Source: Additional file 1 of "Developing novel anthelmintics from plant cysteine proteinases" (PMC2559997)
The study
The authors review work, much of it their own, on cysteine proteinases (protein-digesting enzymes) from fruits and plant latices such as papaya, fig and pineapple, and on testing them against parasitic intestinal worms in vitro and in infected animals.

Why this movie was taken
To watch one live worm exposed to one purified enzyme. A single adult female Heligmosomoides bakeri, a nematode of the mouse small intestine, was mounted in Hanks's saline under a coverslip supported on petroleum jelly, and 25 µM papain (a papaya cysteine proteinase) was introduced under the coverslip. According to the caption, the worm is already in papain when the movie begins. Single grey-scale view, Zeiss inverted microscope; the worm appears bright on a dark background; no stain or fluorescent marker is mentioned. Images were captured about every 3 s for 30 min; the file was then edited and exported at 10 times original speed, so the exact time per frame is unsure. No clock or scale bar is visible, and no untreated worm is shown.

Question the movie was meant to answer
What, if anything, happens to the movement, posture and body of an adult worm during exposure to papain, and when and where?

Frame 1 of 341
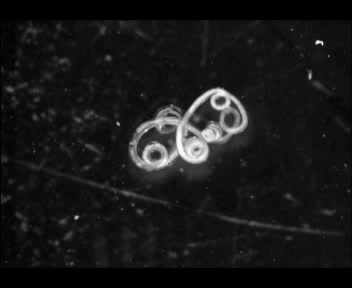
The worm is still a coiled, apparently intact tube, holding the posture this species is known for: adults normally wind themselves around villi in the mouse small intestine. Several tight spirals branch off broader loops along one slender body, and no break, bulge or escaping tissue is evident at this magnification.

A nematode like this works as a pressurised cylinder. A flexible cuticle, built largely of cross-linked collagens secreted by the underlying hypodermis, encloses fluid under pressure. The body-wall muscles run only lengthwise and act against that pressure and the cuticle's elastic resistance. Gut and reproductive tract lie inside; the paler lines within some loops may be these organs, seen by scattered light, though head and tail cannot be identified here.

Papain tests the outer part of this design. In other work, plant cysteine proteinases digest nematode cuticle until the internal pressure ruptures it (PMC8180098). Movement could fail through that loss of mechanical support, or through damage to muscle or nerve.

The enzyme is already present, so this is an early exposed state, not an untreated baseline. The coils look normal but say little about activity: in this species the tight coil is the resting shape, taken even by dead worms, and living ones move by actively stretching parts of the body out of it (PMC11461085).

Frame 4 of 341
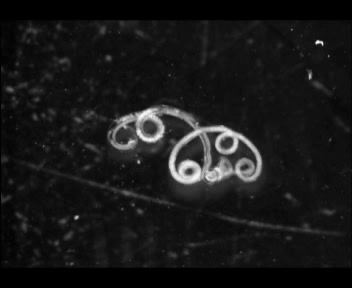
The worm is still actively moving in papain: one half of its body has uncoiled from a closed loop into a long arch ending in a small hook, probably a free end. The other half has swung round but keeps several tight spirals. Marks on the surrounding glass stay put while the body segments change curvature relative to one another, so drift of the whole preparation cannot explain this, and muscle action is much likelier than fluid flow.

Opening a loop is the active half of this worm's movement. Its coil is the shape of least energy, and living worms are thought to stretch out of it by local muscle contraction against that internal tension (PMC11461085); elastic recoil would close the loop, not open it. In other nematodes, excitatory acetylcholine and inhibitory GABA neurons coordinate body-wall muscle. Opening one stretch while neighbouring coils hold suggests that regional control survives.

The body remains continuous, without visible blistering or leakage. The identical images before the change may be repeats, so they do not establish a pause.

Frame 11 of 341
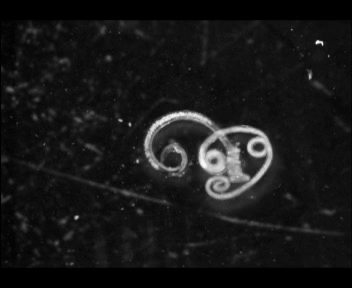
The worm is still reshaping its coils, and the two halves now behave differently. In the more mobile half, the small loop and hooked end give way first to one wider loop, then to a broad C whose tip curls inward and swings clear of the shaft. Curvature is being shifted along the body here, so local muscle is probably still contracting and relaxing.

The other half mostly holds its spirals while its broad loop turns and changes shape. One stack of close turns, now seen side-on, shows that the worm winds as a true helix, which would suit gripping a villus. These turns keep their form while changing direction, as expected if they are at rest in their natural coil and are carried by bending elsewhere, though held muscle tone would look the same.

The mobile half has a beaded outer margin, already present on its earlier loop, and small bumps near its curled tip. Compression wrinkles should favour the inner side of a bend, and the cuticle ridges known in this genus run lengthwise (PMC3671467), so neither readily gives cross-beads here. Internal contents or early surface damage remain possible. No rupture is visible.

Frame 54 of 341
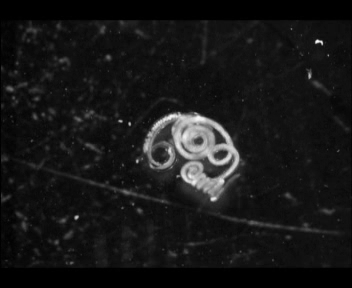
The worm is still working its body, but activity has changed sides: the coiled half now does nearly all the bending, while the beaded arch and its curled tip keep almost the same shape and place. "The more mobile half", as I called the arch earlier, no longer fits.

The largest change came early, as the coiled half swung over the arch and its broad loop was drawn into a wider, multi-turn spiral. Smaller adjustments followed: the helix tilted, a neighbouring loop widened, and a slender stretch now stands away from the helix's outer end. Local muscle probably drives these changes, since separate coils alter differently, though elastic recoil could help.

The arch may be quiet because its muscle or nerve supply is failing, its wall has stiffened, or it is stuck to the glass. Its beading persists on the outer curve, making a momentary bending wrinkle less likely. Early cuticle damage is possible, but this beading predates the stillness and no rupture is visible.

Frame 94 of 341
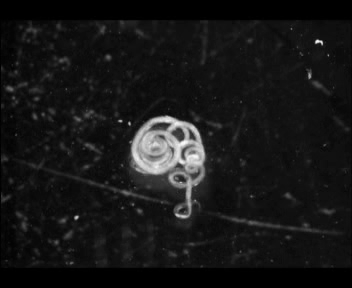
The worm can still both wind and unwind, so its tight coils are not a fixed set of the wall. At the arch end, the quiet arch is progressively taken up into the large multi-turn spiral. An extra turn forms where the two meet, and the spiral then spreads over the arch, although the curled tip barely moves before it is hidden. That weakens my suggestion that the whole arch was failing, stiff or stuck, but the tip might still be.

At the other end, the close-turned helix loosens, tightens and swings round, then opens quickly late in the interval into a slender, nearly straight stretch with a small terminal hook. Straightening is good evidence of working muscle: this species rests in a coil, so a limp or dead stretch would be expected to stay wound (PMC11461085), and the worm must pull itself straight.

Beading now also edges an actively coiling turn, so it does not mark only inactive body. Papain damage remains possible, but no rupture or leakage is visible.

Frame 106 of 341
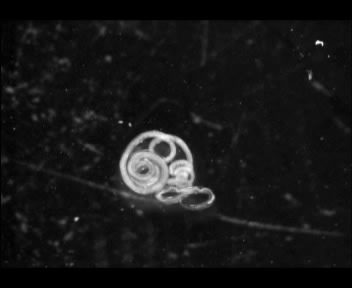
The worm keeps strong control of its slender end, which bends, straightens and recoils repeatedly while the thicker coils mostly hold. The straight stretch first sweeps round to lie along the large spiral, then pulls away with a sharp bend. That bend soon smooths into an arc ending in a small ring, and finally the stretch winds into two open loops. Local muscle probably drives these reversals, at least whenever the end is held out of its resting coil; such irregular stretching and coiling, without a repeating cycle, is how untreated adults of this species move (PMC11461085). The sharp bend's disappearance also argues against permanent buckling of the wall.

Late in the interval the large spiral's centre opens slightly, and the whole coiled body shifts across the glass. The slender end may have pushed it, though fluid flow could also have carried it. Either way, the worm is not firmly stuck, which weakens adhesion as the reason for the arch tip's earlier quiet.

Bright patches travel with the slender end and could be refractile contents or surface change, but no rupture or leakage is visible.

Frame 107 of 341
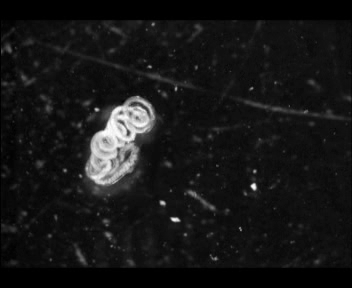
The worm has wound into a compact chain of coils, with its beaded end folded against them. The long glass scratch has jumped with the field, so the view was moved and some time was probably cut here; I cannot say how quickly this happened. The worm has also shifted relative to that scratch, confirming that it is not firmly stuck, though fluid may have carried it.

The wide spiral and its open loops have given way to several small, overlapping turns. This is close to the species' resting shape, which even dead worms adopt (PMC11461085), so it could reflect relaxation as well as active winding, and a single frame cannot show which.

The loop at one end is rough, with close-set bumps, while neighbouring coils look smoother. It is probably the beaded arch seen earlier, because it shows the same row of beads and ends in a curl, so the roughness need not be new damage. Internal contents, compression folds or papain loosening the cuticle locally could all produce it. The faint haze beside this loop may be out-of-focus scatter or shed material; no clear rupture is visible.

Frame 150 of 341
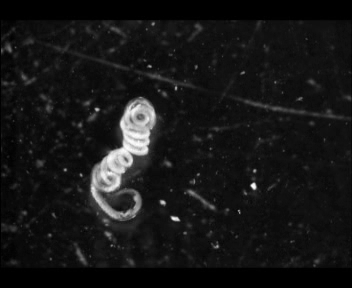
The worm at first lies almost still for a good part of the interval, with only slight shifts in the turns opposite its rough end, then becomes active again. The rough loop loosens and swings away from the coil stack as a broad hook whose curve keeps widening. Because the resting shape of this species is a coil, this opening is probably active stretching by local muscle, so the quiet spell was a rest rather than failure. Late in the interval the remaining coils pull apart into two groups, one showing a neat side-on helix, as if each group stays at rest while the stretch between them bends.

The rough shaft looks smoother along its outer edge as it opens, with finer, more regular beads, so compression folds or viewing angle probably exaggerated its roughness. Bumps persist inside the curled end, just before the body narrows to a thin tip. That narrowing suggests the tail; in a related species the vulva lies close to the tail (PMC3671467), so the bumps could belong to the vulval region as well as to early damage. The haze moves with the loop, favouring out-of-focus scatter over shed material, and no rupture is visible.

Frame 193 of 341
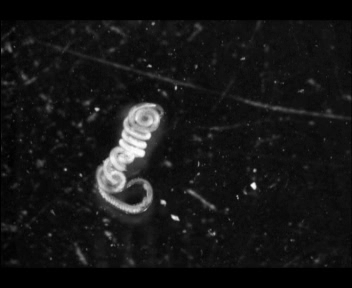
The worm still moves in papain, but it now mostly flexes an already coiled body. It first draws its two coil groups together, straightening the kink between them, probably by changing muscle tone in the linking stretch. The largest move follows as a single big step: the lower coils shift, and the open shaft and its curled end swing up and across. The worm roughly holds this posture for a while, then swings back in a few quick steps, while the upper helix stays tight and the middle turns separate again. Stepwise return after a hold suggests muscle acting, with elastic recoil helping. The smaller repertoire might mean fatigue, early papain weakening or ordinary rest, and without an untreated worm I cannot choose.

The shaft's outer edge again shows regular beads, so the earlier smoothing was probably a change of viewing angle. Compression folds fit poorly on an outer curve, and the genus's cuticle ridges run lengthwise, so rows of eggs in the uterus are a better guess. Coarser bumps persist inside the curled end, where normal anatomy, folding or local damage could produce them. A dim rim beside the top spiral may be a defocused turn or lifted cuticle, but I see no clear rupture.

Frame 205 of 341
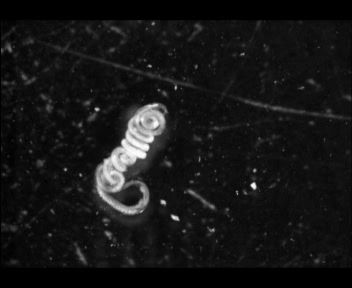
The worm is now nearly quiet, resting in its coils while its posture changes only slightly. The upper helix gradually leans a little farther over, and the open, curled end eases the opposite way. Marks on the glass stay put. Slow changes in local muscle tone or elastic recoil could produce this, and because the two ends move in opposite directions, slight passive turning of the whole body could contribute. No vigorous bend or reversal appears, but quiet alone does not show failure: the worm was just as still soon after it wound into this chain of coils and then moved again, and coils need no effort to hold in this species.

The dim rim beside the top spiral travels with it and now stands out as a curved strip that seems to continue from the outer turn. This favours a slender turn or body end over lifted cuticle, without excluding the latter. The shaft's beads and the bumps inside the curl are unchanged, and I see no rupture or leakage.

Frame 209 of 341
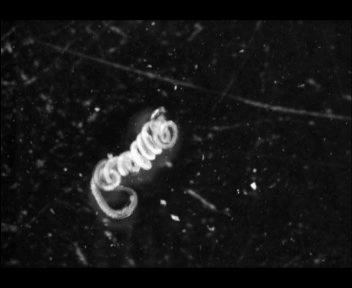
The worm makes two abrupt changes of posture, each as large as its movements when it was plainly active, so the preceding quiet was not the end of its bending. The helix leans over in two steps, with little change between them. In the second, larger step, its end spiral tips toward edge-on, a gap opens behind it, and the middle turns regroup. Because the spacing between turns changes, passive turning of the whole body cannot be the full explanation. Local muscle pulling turns out of their resting coil would fit best, although a sudden mechanical release, if the wall gave way, could also jolt the coils. The curled end narrows slightly and shifts the opposite way.

The strip beyond the end spiral now stands off as a small, bright-edged hook with a darker interior. It is probably the worm's slender end seen obliquely, since that end was last seen free of the coils; lifted cuticle remains possible. A small knob becomes clear beside the lower coils with these two steps: perhaps a hidden tip, attached material or a local swelling. It does not prove papain damage, and no leakage is visible.

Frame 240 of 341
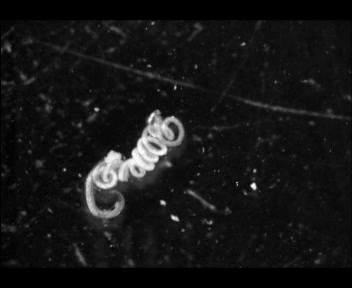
The worm's body wall has probably failed beside the lower coils, and internal pressure is pushing tissue out. The small knob I noted there swells steadily into a lumpy, bright mass several times larger, then slows and stays about the same size. A hidden tip no longer fits. Because the mass stays attached and enlarges in one place, a herniated loop of gut or uterus is likelier than settling debris. In other work, plant cysteine proteinases weaken nematode cuticle until internal pressure ruptures it and the worm eviscerates (PMC8180098); this is the first strong sign of that here, although the tear itself is not visible. Prolapse through the vulva is a poor fit, because the mass sits at least ten body widths from the thin, probably tail, tip, far from where the vulva should lie.

Meanwhile the helix loosens: its end spiral widens, its turns separate, and a gap opens between it and the lower coils. The beaded end instead curls inward slightly. Fading muscle tone should not open the coils, since intact dead worms of this species stay tightly wound. Loss of pressure, a weakened wall that no longer holds its natural coil, or residual active stretching would fit better. No vigorous bend appears.

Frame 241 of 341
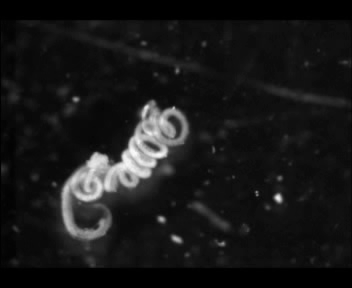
The worm shows no clear change in posture or damage here: it holds the same loosened helix, lower coils and open, curled end. Its larger size comes from a closer view, because the distances between specks on the glass grow by the same proportion. The bulging mass enlarges only in step with the rest, so the outflow has not visibly resumed. Time may have been cut at this change of view, but the unchanged coils suggest either a short gap or a nearly motionless worm.

The mass stays attached beside the lower coils and lies in focus with them, while marks on the glass blur. This supports tissue pushed out through a failed body wall over debris stuck to the glass. Its compact, lumpy form would fit herniated gut or uterus better than a clear, fluid-filled blister, although the tear remains hidden. The held coils could reflect residual muscle tone or passive set, and do not show whether the worm is alive.

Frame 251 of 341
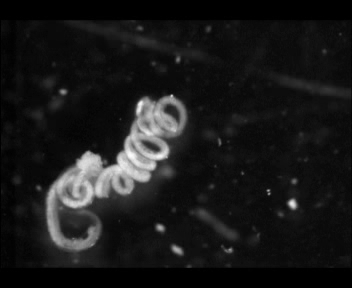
The worm is almost still, and its body-wall failure appears to have stalled rather than spread. After a refocus, the helix loosens a little more in continuous view: its end spiral lifts and one turn below it opens wider, while the lower coils and the lumpy mass hold. The rest of the interval shows hardly any change. The view then moves closer again, possibly with a time cut, but once that enlargement is allowed for, coils and mass match across it. Falling internal pressure could have ended the outflow, or the protruding tissue could be plugging the opening.

Weak muscle activity or softening of a wall that normally springs back into its coil could open the helix like this, so it is no firm sign of life.

While focus was sharper, regular beads lined the open shaft, with no second rupture. Glass marks sharpened along with the worm, so my earlier focus argument that the mass was not on the glass is weak; its growth and attachment remain the better evidence.

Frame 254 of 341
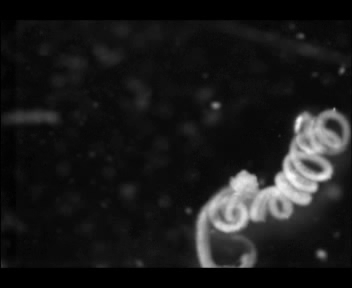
The worm holds the same posture and its ruptured region looks unchanged, so neither muscle nor internal pressure is visibly reshaping the body here. For most of the interval nothing moves. The view then shifts and moves slightly closer, possibly with another time cut. Once that is allowed for, the helix, lower coils and mass keep about the same size and spacing, and the worm keeps its place among the specks on the glass. The earlier slow opening of the helix has not clearly continued, which gives no support to ongoing active movement.

The mass is still compact, lumpy and attached, with no visible spread into the saline. That fits gut or uterus held together by its own tissue and plugging the opening, or an outflow that stopped as pressure fell. Retained coils do not show that the worm is alive, because dead worms of this species also stay coiled (PMC11461085). The curled end is now partly out of view, so later damage there could be missed.

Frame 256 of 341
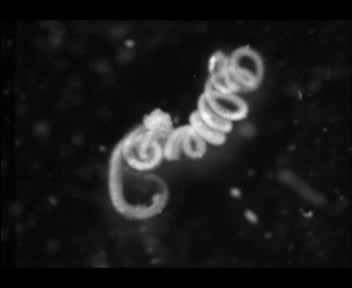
The worm stays motionless in its loosened coils, and the ruptured region has not advanced. The view is moved, perhaps with another time cut, but the helix, lower coils and lumpy mass shift by about the same amount as the specks on the glass. Neither muscle action nor escaping pressure has therefore clearly altered the body.

The recentred view answers the doubt I left about the hidden curled end: its wall is continuous, with the same coarse bumps inside the curl, although focus is too soft to judge fine beading. No second herniation is visible, so the obvious failure remains local. One weak point may have given way first and relieved the pressure that would strain the rest of the wall, though papain could still be softening it invisibly.

Two bright bodies lie apart from the worm, each about as long as the body is wide. Both were already on the glass, in the same arrangement, long before the mass appeared, so they are not eggs or tissue released through the rupture.

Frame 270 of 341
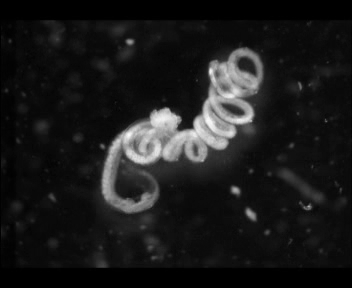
The worm is no longer motionless: its posture shifts slowly while marks on the glass stay put. After a refocus, perhaps with time cut, the lower body turns a little, carrying the mass one way and the open, curled end the other. The shaft then keeps drifting outward, and the helix bows and separates further from the coils below, while its end spiral barely moves. That unequal motion rules out simple drift of a rigid body. Simple elastic recoil should tighten the coil rather than open it, so a softened wall losing its natural coil, pulled by fluid flow, or weak muscle activity are the likelier causes. A loose crumb creeping across the glass shows that some flow is present, so this is not proof of life.

The mass moves with the neighbouring coils, strengthening the case that it is attached tissue. It stays nearly the same size, now clearly lobed, with paler material joining it to the body, as expected of herniated organs rather than a simple blister. No second rupture is visible.

The two bright bodies stay fixed on the glass and look angular in sharper focus, as crystals or debris would.

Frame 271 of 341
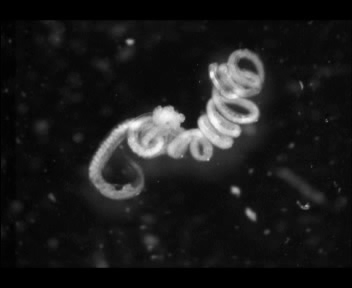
The worm's open end swings out from the lower coils in one sizeable step, continuing the drift seen just before. The shaft pivots near the ruptured region while the helix and lower coils edge slightly the other way, and most marks on the glass hold still. The body is therefore bending at that junction. A loose crumb also jumps farther than between the preceding images, so a little time was probably cut and the step may be the slow drift seen across a gap. A weakened, depressurised wall yielding to gentle flow would fit, but a muscle contraction stretching the junction could do the same; recoil into the resting coil would pull the other way.

The mass keeps about the same size, so little further tissue has probably emerged, but its lobes look rounder and pale strands beneath it now span the widened space toward the neighbouring coils. These may be stretched gut or reproductive tract, or torn wall. Ridges across the shaft look sharper, perhaps from turning or focus, perhaps from wrinkling of a slack wall; no second rupture is visible.

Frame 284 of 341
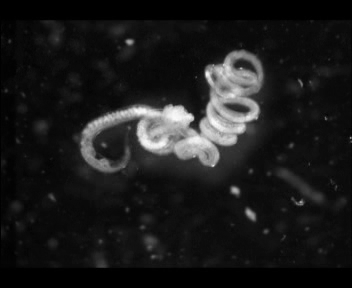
The worm's open end keeps swinging outward, now as a steady, one-way drift. The shaft goes from hanging steeply beside the lower coils to a low arch, carrying its curled end with little change of curl, so the bending is concentrated between the ruptured region and the shaft. The lower coils and mass move toward the helix as the small linking turn tips and partly closes. Smooth motion without reversal fits passive yielding of a depressurised body better than active bending. Loose debris also shifts slightly, so fluid flow probably helps, but it cannot alone explain such unequal movement along the worm; a locally softened junction may.

The mass travels with the lower coils at about the same size, so outflow has not visibly resumed. Ridges now stand out along the arched shaft, a little under half a body width apart. Eggs lying across the uterus would give about that spacing. Wrinkling of slack wall may exaggerate them, but similar beading preceded the rupture, so pressure loss cannot be their only cause. A thin outer line runs beside the ridged contents near the shaft's base, perhaps the cuticle standing slightly clear. The lump inside the curl looks ragged, perhaps from local surface damage, with no clear second herniation.

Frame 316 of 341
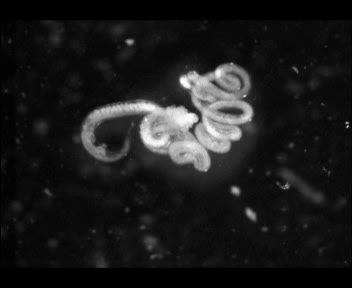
The worm's damaged body keeps slowly changing shape, but the bending has moved mainly to the helix. Its outer part leans steadily toward the ruptured region, the end spiral's open centre closes up, and a gap widens between that spiral and the ring-like turn below. The shaft's outward swing has slowed greatly. Movement this gradual, without reversal, fits uneven softening of a depressurised wall, though residual muscle activity could contribute. Loose specks and a crumb drift together across fixed glass marks, so flow or a slipping coverslip may be tugging on the worm, but neither alone explains turns changing their spacing.

The small hook beside the end spiral now projects as a bright, knobbed tip. It could be a loop or body end turning into view, or a second bulge from a weakened wall; its turning along with the helix favours the first, without settling it. The original mass keeps nearly the same size, but a rounded lobe stands out at its helix-facing edge, so slight further extrusion is possible.

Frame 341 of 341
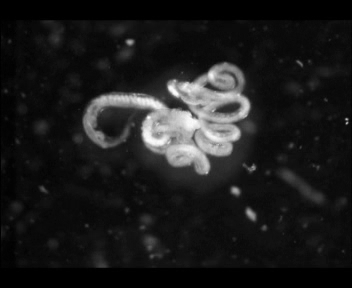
The worm's slack body keeps folding slowly, with no vigorous or reversing movement. The helix leans further toward the ruptured region until its turns crowd the mass, most clearly at the end. The shaft and curled end also continue to lift outward. Loose debris drifts toward the worm past fixed marks, and faster than before, so flow probably drives part of this; weak muscle activity cannot be excluded.

The mass looks smoother and broader but shows no clear outflow, so the lobe I noted gives little support for renewed extrusion. The knobbed tip turns into a slender, folded projection, favouring a body end or loop over a second bulge. The thin rim along the shaft, earlier faint near its base, stands clearer of the ridged contents, possibly cuticle separating as papain loosens it or contents shrink, though a wall fold seen edge-on could look similar.

Overall, the worm still made two large moves just as the knob appeared, and none of that size in its coils after the mass had grown. That order fits wall failure ending movement. The loosened final helix is also not the tight coil that intact dead worms take (PMC11461085), so the wall may no longer hold its natural shape. Without an untreated worm this cannot prove papain the cause, or show death.

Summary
A nematode moves by lengthwise muscle acting against internal pressure and an elastic, collagen-rich cuticle, and the same wall must hold in its gut and reproductive tract. In this species the tight coil is the resting shape, taken even by dead worms; living worms actively stretch out of it, in irregular, non-repeating movements (PMC11461085). Opening a coil is therefore better evidence of working muscle than holding one.

Already in papain at frame 1, the worm wound, unwound and reversed bends vigorously through frame 106, with separate regions acting independently. After a cut it lay almost still in compact coils to about frame 129, then opened a loop by frame 150 and made several further large moves to frame 184. It was quiet again at 194–205, then made two large steps at 206 and 209, as a small knob became clear beside the lower coils. The knob swelled to a lumpy mass by about frame 229, probably organs pushed out through a failed wall. The mass then stopped enlarging clearly, and the worm was almost still to about frame 256. From frame 256 to 341 the body slowly opened and folded without reversal, probably a softened, slack tube helped by fluid flow.

The file holds only about 140 distinct images, each shown for two or three frames; at one per 3 s that is about seven minutes, not 30. Much is cut or the spacing differs, so frame numbers give order but not reliable minutes.

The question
The movie answers this partly. It clearly shows change in movement and body: vigorous coiling (frames 1–106), bouts of movement between quiet spells (107–209), one local herniation beside the lower coils (growing 206–229), then near-stillness and slow, one-way deformation. Posture went from tight, actively remade coils to a loosened helix and an outswung shaft. Movement became intermittent before the herniation, but its last large steps in the coils came as the knob appeared.

The movie does not show that papain caused this, because there is no untreated worm and mounting, pressure or time in saline could contribute. Other work makes papain plausible: in dead-worm tests 1 µM papain destroyed this species within 10 min while inhibitor-blocked papain left it intact, and living worms showed cuticle damage after 15 min in 200 µM (PMC8180098). The tear, cuticle digestion and death are not directly visible here.

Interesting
1. Failure stayed local. One region herniated while no second clear rupture appeared. Prolapse through the vulva is unlikely, because the mass lies at least ten body widths from the thin, probably tail, end, and in a related species the vulva is close to the tail (PMC3671467). I am fairly sure of the protrusion, less sure of its exact site. Mark head, vulva and tail and examine many treated and untreated females by histology or electron microscopy.

2. The worm did not end as a tight coil. Intact dead worms of this species are tightly wound, yet here the helix loosened after the mass grew. Papain may destroy the wall's natural coil, pressure loss may do it, or weak muscle and flow may hold it open. My confidence is moderate. Compare worms killed by heat, by puncture and by papain, with inhibitor-blocked papain as control, and with flow stopped.

3. Beads on the shaft predate rupture, while late frames show regular cross-ridges a little under half a body width apart and a thin outer rim. Natural cuticle ridges run lengthwise in this genus, so eggs lying across the uterus or wall folds fit the ridges better, and the rim may be cuticle separating from its contents. My confidence is low. Follow labelled cuticle and eggs at higher magnification, then section the same region.

